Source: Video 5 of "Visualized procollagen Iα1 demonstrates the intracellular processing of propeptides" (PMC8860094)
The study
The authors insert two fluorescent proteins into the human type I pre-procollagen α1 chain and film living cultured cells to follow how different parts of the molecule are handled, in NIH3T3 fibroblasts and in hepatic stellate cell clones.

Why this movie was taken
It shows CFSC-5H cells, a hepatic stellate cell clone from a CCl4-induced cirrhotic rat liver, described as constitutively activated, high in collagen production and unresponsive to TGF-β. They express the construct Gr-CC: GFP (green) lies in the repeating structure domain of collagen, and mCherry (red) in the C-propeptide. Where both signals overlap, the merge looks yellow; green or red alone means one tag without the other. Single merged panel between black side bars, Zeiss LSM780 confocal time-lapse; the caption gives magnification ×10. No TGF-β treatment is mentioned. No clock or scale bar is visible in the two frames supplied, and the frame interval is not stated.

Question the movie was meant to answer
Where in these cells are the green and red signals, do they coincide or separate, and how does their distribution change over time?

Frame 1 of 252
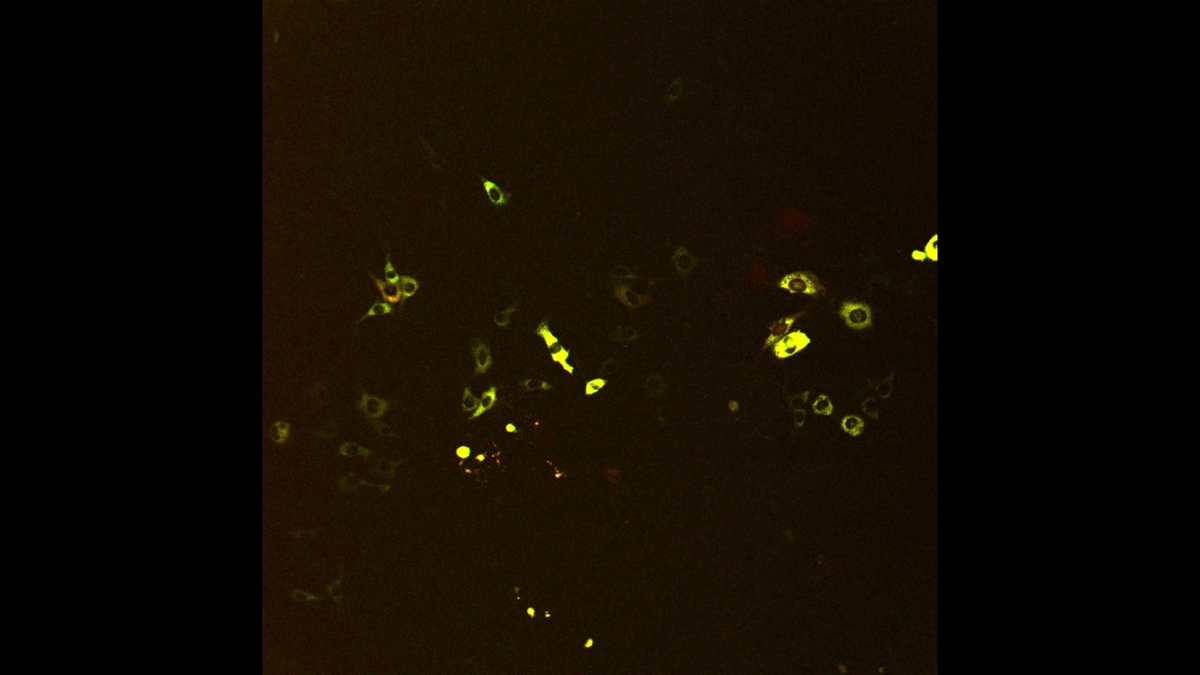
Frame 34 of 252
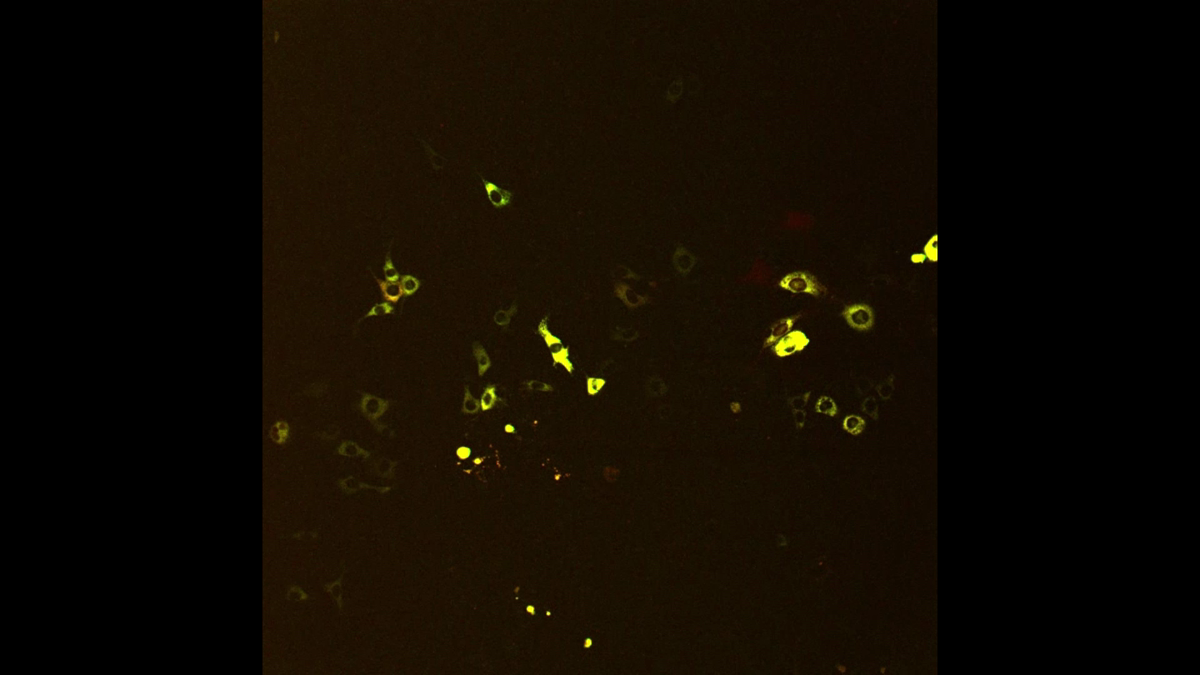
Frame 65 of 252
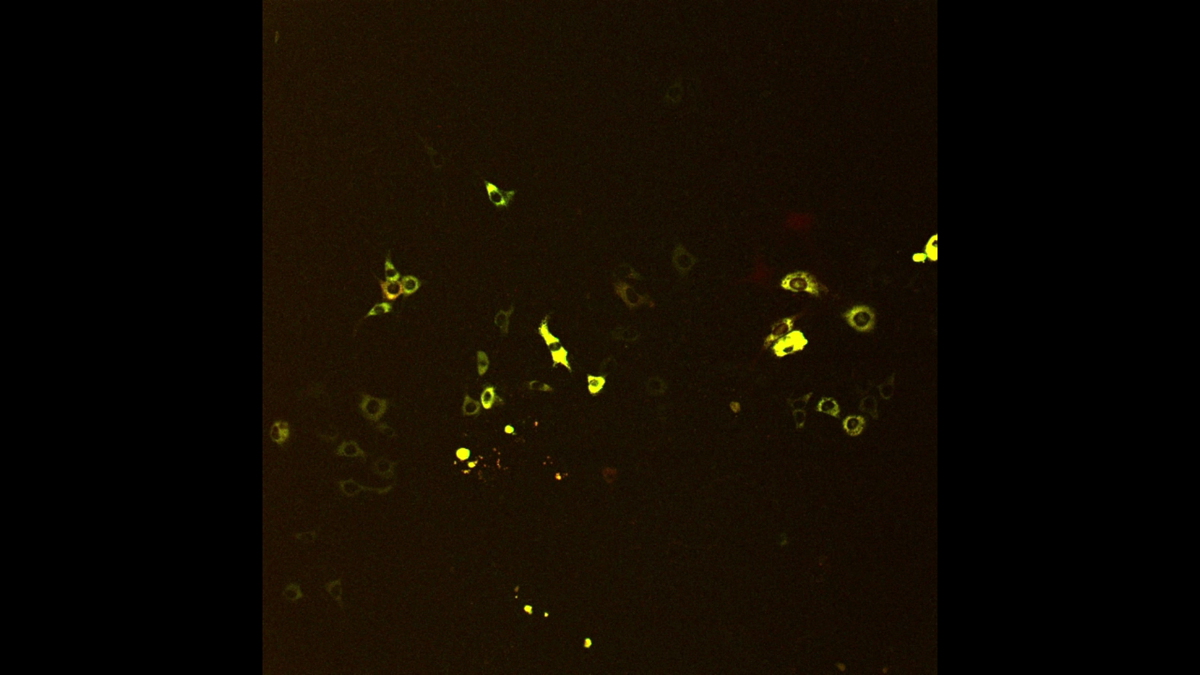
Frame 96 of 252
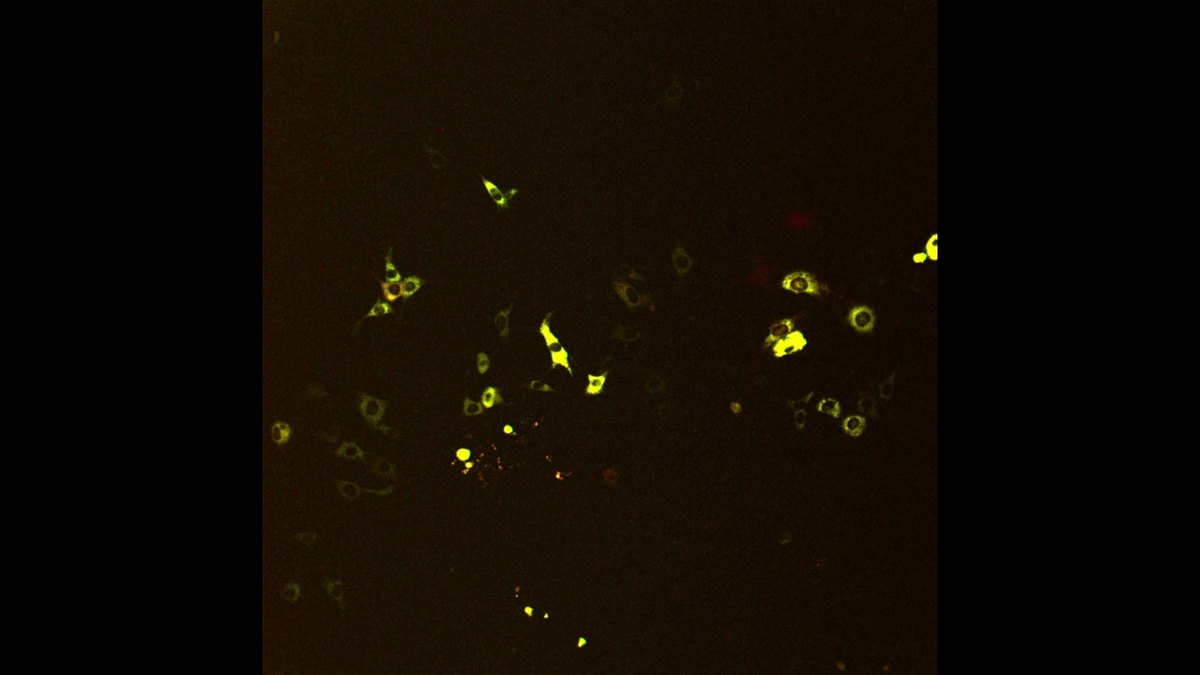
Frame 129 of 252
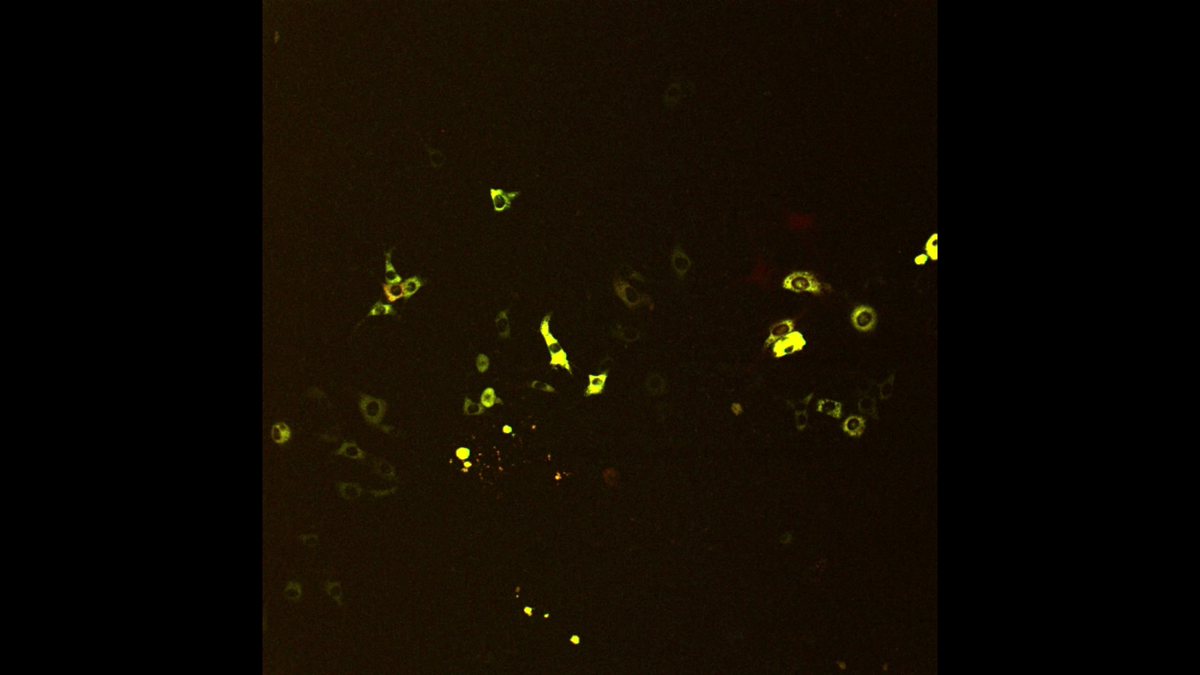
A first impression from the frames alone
Touching cells keep different tag ratios although one construct encodes both tags. Seen: the middle cell stays mCherry-weighted in every sheet while neighbours in the same light field stay GFP-richer. Earlier measurements gave about 1.2 against 0.74, even as both tags in the middle cell rose by about half. A faint cell to the right of the cluster, above the spindle cell, also looks mCherry-weighted throughout. Established: one chain carrying both tags should give a fixed ratio when intact, mature and equally fluorescent. Inference: a lasting single-cell property sets the ratio, such as procollagen residence time, acidic routing that dims GFP, intracellular cleavage or a rearranged construct. Persistence argues against a brief pulse of cleavage or release.

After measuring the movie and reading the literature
Neighbouring cells keep different red-to-green collagen tag ratios
One liver cell stays redder than the three cells touching it at all 42 real time points, although all should make the same two-colour collagen, and lasting differences of this kind are also seen among 52 cell-sized objects of another movie, but the cause is untested.

What is untested comes first: the movie cannot say why one cell is redder. That needs sequencing of the plasmid in single cells, a pH test and per-cell protein data, none of which exist here.

What is seen is firm. Four stellate cells touch, all given one procollagen chain with GFP in the collagen repeat and mCherry in the C-propeptide. The middle cell is orange, its neighbours yellow-green. Its red/green ratio is 1.17 at the start and 1.19 at the end, against 0.67-0.77 in the three neighbours. It is highest at 42 of 42 real time points under five measurement settings.

Shared lighting and scaling cannot separate touching cells, and clipping hides the gap. An added red haze is harder to dismiss. Red rises more steeply with green in this cell at 42 of 42 points, which favours a proportional difference. But when clipped pixels are dropped, the absolute red excess stays constant and the haze model predicts the end ratio nearly as well. Keeping clipped pixels favours a proportional difference (1.15 seen, 1.08 predicted). A partial red haze remains possible. The reported rise of both tags by half also depends on the mask: 42%, about 25%, or nearly none.

The middle cell is the strongest case in its field. Of 18 other matched objects, 16 stay on the same side of the median, but only two start above 1.1: the faint cell named by the first reader, which falls to 0.99, and a blob beside it. In Video 4, another construct in NIH3T3 cells, 46 of 52 objects keep their side (rho 0.85; -0.08 for neighbours). In Video 6, seven cells largely keep rank across depth, though ratios rise 10-30% with depth. Video 1 has five matched objects; Videos 7 and 8 could not be measured.

The likeliest cause is that cells differ in how long tagged chains or mCherry fragments persist, since two tags on one protein act as an age timer (TimerQuant). The paper reports retained mCherry fragments in NIH3T3 cells. Against this, two CFSC-5H blots show no new small fragments, though bulk blots cannot exclude a few cells. Cells were transiently transfected, so a damaged plasmid is a serious rival.

The authors print the orange cell in Fig 6B without comment; referees raised uneven expression and unequal mCherry. I found no per-cell ratio analysis in what I read. What is left as new is modest: with this reporter, colour in a single cell should not be read as processing without that cell's own baseline.

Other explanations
1. Rearranged or partly expressed plasmid, or one tag misfolded in some cells, about 30%. For: PEI transfection, proportional difference, nearly red-only cells. Against: nothing direct; V4 and V5 values look continuous. Needs sequencing. 
2. Added red signal (autofluorescence or an overlying red-only cell), about 12%. For: red-only cells exist here; red excess is strongest at a rim early on; with clipped pixels dropped, the absolute red excess did not change (32.1 to 32.1); with dropped pixels a constant added red predicts an end ratio of 1.12-1.21 against 1.17-1.21 seen, so that version of the test does not discriminate. Against: with clipped pixels kept it predicts 1.08 against 1.15 seen; slope is highest in the middle cell at 42 of 42 points. Could contribute part. 
3. Focus height, about 8%: V6 ratios rise 10-30% along the depth series, less than the roughly 60% gap here, and rank order mostly holds. 
4. Display scaling, lens shift or illumination, about 3%: touching cells share settings; clipping lowers the middle cell's ratio, so it hides the gap. No significant trend with x (rho 0.36, p=0.11, n=21), though the trend is not zero. 
5. Dose or maturation alone, about 2%: no link to brightness (rho 0.18, p=0.45). 
Bleed-through of GFP into red could set the 0.65 floor; not testable.

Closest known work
Nearest opened: PMC4725204 TimerQuant (passages): ratio of two fluorophores on one protein depends on protein lifetime, not production. Same principle; designed timers in zebrafish, no procollagen. 
PMC8860094 (source, opened): same construct; separation within cells, not stable differences between cells. 
PMC6331724 (passages): lysosomal clearance of procollagen by ER-phagy, about 20% of type I; no two-tag ratio. 
Abstract only: PMC4207750 (green dims in acid in tandem LC3), PMC5802385 (GFP and mCherry maturation), PMC6562512 and PMC3174979 (stellate cell heterogeneity). 
Left as new: only the counts showing that this dual-tagged procollagen has a lasting cell-specific colour baseline.

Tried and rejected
Brief pulse of cleavage or release: not supported, ratio nearly flat over 42 time points. Additive red: tested three ways, disfavoured as the whole cause but not excluded as a part; two versions did not discriminate. Segmentation leak or shared regional colour: nearest-neighbour control in V4 gave rho -0.08 against 0.85 for the same object. Debris driving persistence: removed, rho 0.88, n=18. Discrete classes: not seen, no formal test. Automatic segmentation merged the cluster, so hand-read nuclei were used. V1 and V4 persistence uses pixel overlap and so favours stationary objects (52 of 153 in V4). Six literature searches found no per-cell ratio report for dual-tagged procollagen.

